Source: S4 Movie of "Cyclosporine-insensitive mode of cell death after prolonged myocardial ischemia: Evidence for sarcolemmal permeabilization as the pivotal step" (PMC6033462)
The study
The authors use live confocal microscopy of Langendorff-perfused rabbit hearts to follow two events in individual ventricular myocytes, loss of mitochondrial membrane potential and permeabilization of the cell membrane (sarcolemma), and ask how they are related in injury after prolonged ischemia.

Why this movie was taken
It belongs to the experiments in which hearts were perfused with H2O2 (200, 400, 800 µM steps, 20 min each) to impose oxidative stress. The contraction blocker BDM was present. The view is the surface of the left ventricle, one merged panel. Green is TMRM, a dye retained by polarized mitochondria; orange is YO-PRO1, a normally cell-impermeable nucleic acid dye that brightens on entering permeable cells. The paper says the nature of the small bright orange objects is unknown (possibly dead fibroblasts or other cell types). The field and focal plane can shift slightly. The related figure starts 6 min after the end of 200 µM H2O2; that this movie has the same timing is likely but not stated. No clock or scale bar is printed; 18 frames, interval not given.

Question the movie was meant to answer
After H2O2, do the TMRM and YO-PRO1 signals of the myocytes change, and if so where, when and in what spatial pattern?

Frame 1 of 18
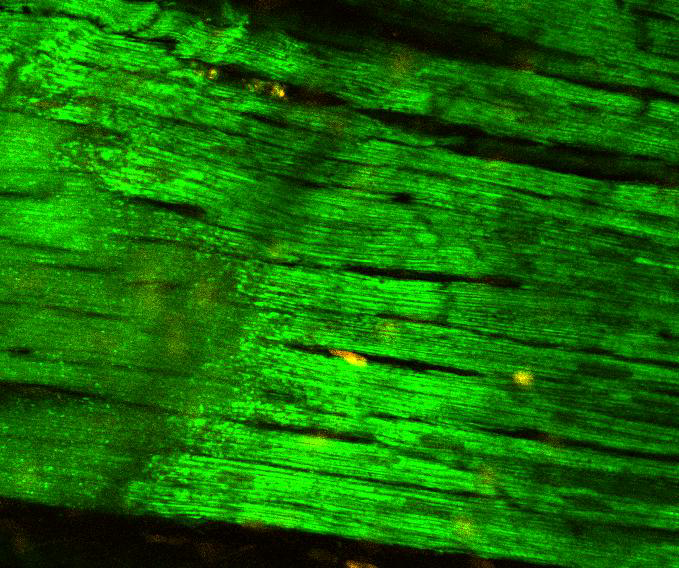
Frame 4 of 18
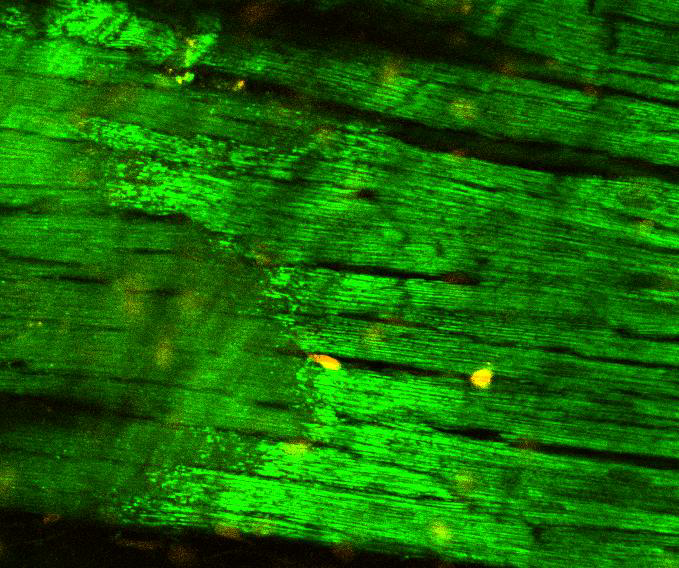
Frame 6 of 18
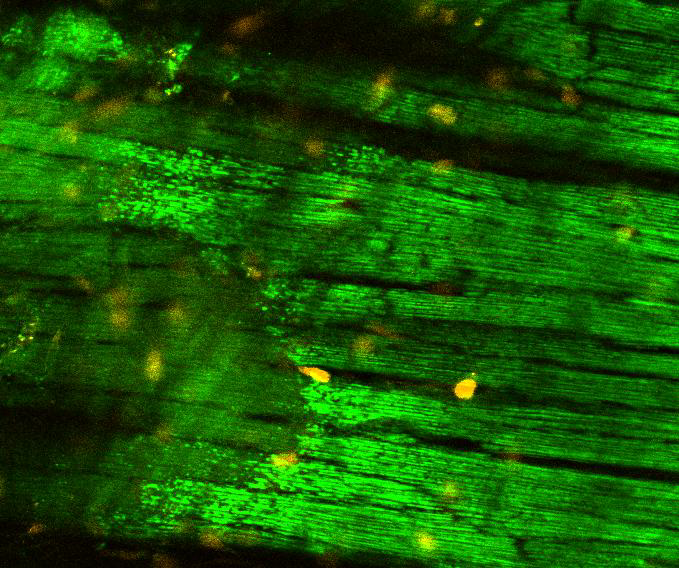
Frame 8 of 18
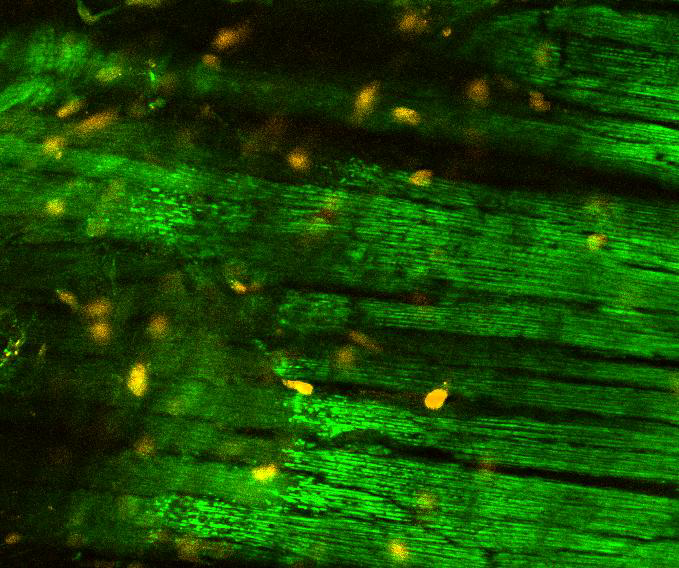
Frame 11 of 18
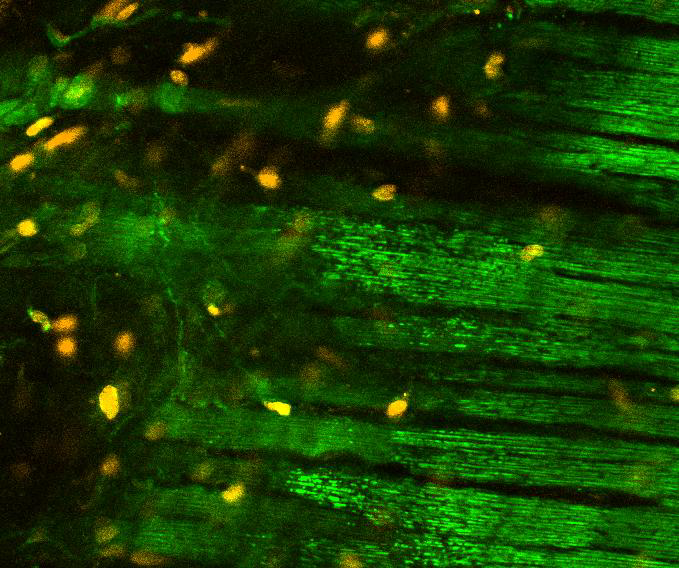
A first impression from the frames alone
A travelling band of shortening begins in myocytes that still hold TMRM and ends about when they become haze. Seen: the distance between the two cleft objects falls by about a third, almost all of it by frame 11, then stays nearly constant while both objects move together. Shortening then appears in the stretch ahead, up to the YO-PRO1-bright object of the upper strip. Much of it occurs while local mitochondria are still in rows or specks. Inference: contracture starts with partial mitochondrial failure and may be upstream of the final collapse rather than its result. A Ca2+ rise that both shortens the cell and triggers permeability transition would fit, as would ATP hydrolysis by already failed mitochondria causing rigor. BDM should suppress ordinary crossbridge force. The myocytes shorten without visible YO-PRO1 filling, so contracture and membrane rupture are separable here.

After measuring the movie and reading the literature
Heart fibres mostly shorten before mitochondria lose charge
In one movie of a rabbit heart stressed with hydrogen peroxide, a band in which muscle fibres shorten by up to about a third moves along the surface, mostly just ahead of the wave in which mitochondria lose their charge, although a drug meant to block contraction was present.

What cannot be settled comes first. There is one H2O2 movie, one heart and one optical plane, with no ATP or Ca2+ signal. Mechanism and causal order are untested.

The movement itself is real. Two YO-PRO1-bright objects in a cleft between fibres approach from 172 to 118 px by frame 11 and then barely change. Tracking of fibre texture reproduces this. In all 17 frame intervals the band contracts 4-8% per frame along the fibres while transverse strain stays near 1% or less, and object pairs show the same anisotropy. Zoom or refocusing would not do this.

The shortening zone moves rightward with the TMRM boundary and lies mainly on its charged side, peaking roughly 50 um ahead, though the boundary fit is biased and the window wide. It comes in two pulses rather than as a steady band. In the best strip, below the cleft, 6 of 8 material segments did more than half their shortening while still bright or speckled; one was about even and one shortened mostly during or after haze. An automated count agrees only loosely: shortening led in about 40 of 51 segments, but the two times were uncorrelated, and the last fifth of shortening coincided with collapse. Other strips were unusable for order because tracking jumps at frames 11-12. So "mostly before, finishing at about the collapse" is fair; "always before" is not.

I favour rigor: failing mitochondria lower ATP, cross-bridges lock and shorten the cell, and the remaining mitochondria then collapse. BDM argues against Ca2+-driven force, since in rat hearts 20 mM BDM abolished contraction bands while Ca2+ waves continued. Against rigor, the same study saw quiescence under FCCP, and here some segments shortened while mitochondrial rows looked intact. Deeper layers that collapsed earlier could also drag the surface, which would make surface order misleading.

In reperfusion movies S5 and S3, tissue also converges around the single cell losing TMRM, so contraction with potential loss is not special to H2O2. A multicell band appears in 0 of 4 of those movies, two of which could not be tracked.

The paper prints the evidence without remark. Fig 4A-D is this movie and its arrowed fiducials visibly approach, yet the legend speaks of slight changes in field and focus. Contraction is discussed for reperfusion only. Low-ATP rigor is established, and a 2025 review calls wavefront progression of hypercontracture unknown in reperfused myocardium. What is new is the measured shortening travelling with this wave. I score it a new case of a known kind.

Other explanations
1. Hidden depth or side coupling, about 0.2: deeper or neighbouring layers collapsed and contracted earlier and dragged a surface layer that still held charge. For: one plane only, fibres are mechanically linked, the band spans cells. Against: the deeper front must lead consistently. Not excluded; it may coexist with rigor.

2. Ca2+ wave that both shortens the cell and triggers permeability transition, about 0.2. For: shortening mostly leads. Against: BDM, minutes-long timescale. No Ca2+ data.

3. Contracture strictly after complete local collapse, about 0.07. For: 1 of 8 strip segments and about 11 of 51 automated segments. Against: 6 of 8 strip segments.

4. Parallax, tilt, focus drift or scaling, <0.03. A 34% foreshortening needs about 48 degrees of tilt; transverse spacing is unchanged. Focus and brightness do shift at frames 11-12, after most of the cleft shortening.

5. Tracker locked to the TMRM edge, <0.03. YO-PRO1 objects give the same strain.

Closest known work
Nearest opened: PMC6033462 (same movie). Same: H2O2 TMRM wave crossing cells without early YO-PRO1 uptake; contraction noted in I/R deaths. Left as new: that this wave carries real uniaxial shortening of up to about a third, mostly ahead of local TMRM loss.

PMC12325465 (opened, selected passages): review; rigor at low ATP, mPTP-hypercontracture link, and wavefront progression of hypercontracture in reperfused myocardium called unknown. Differs: I/R, no imaged strain.

PMC9842683 (opened, selected passages): saponin-perfused rat hearts; TMRM lost cell by cell; contraction bands blocked by 20 mM BDM. Differs: permeabilised membrane, no front.

PMC2813265 and PMC7519669 (search openings only): ROS-induced ROS release models of depolarisation waves; no mechanics in the openings.

Established knowledge, not opened: rigor shortening around final potential loss in metabolically inhibited single myocytes, and cell-to-cell spread of hypercontracture. Searches did not reach those papers, so novelty is limited by that.

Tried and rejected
Parallax, zoom, focus drift: rejected by transverse strain and object pairs. Tracker following the TMRM edge: rejected by YO-PRO1 objects. Bulk timing lag: noisy, about 11 of 51 segments opposed, correlation 0.05, so not relied on. Upper and bottom strips for order: rejected because of lengthening and jumps around frames 11-12. Small-window segments after frame 9: unreliable. I/R movies as clean negatives: rejected, S5 and S3 show local convergence, S1 and S2 fail tracking.

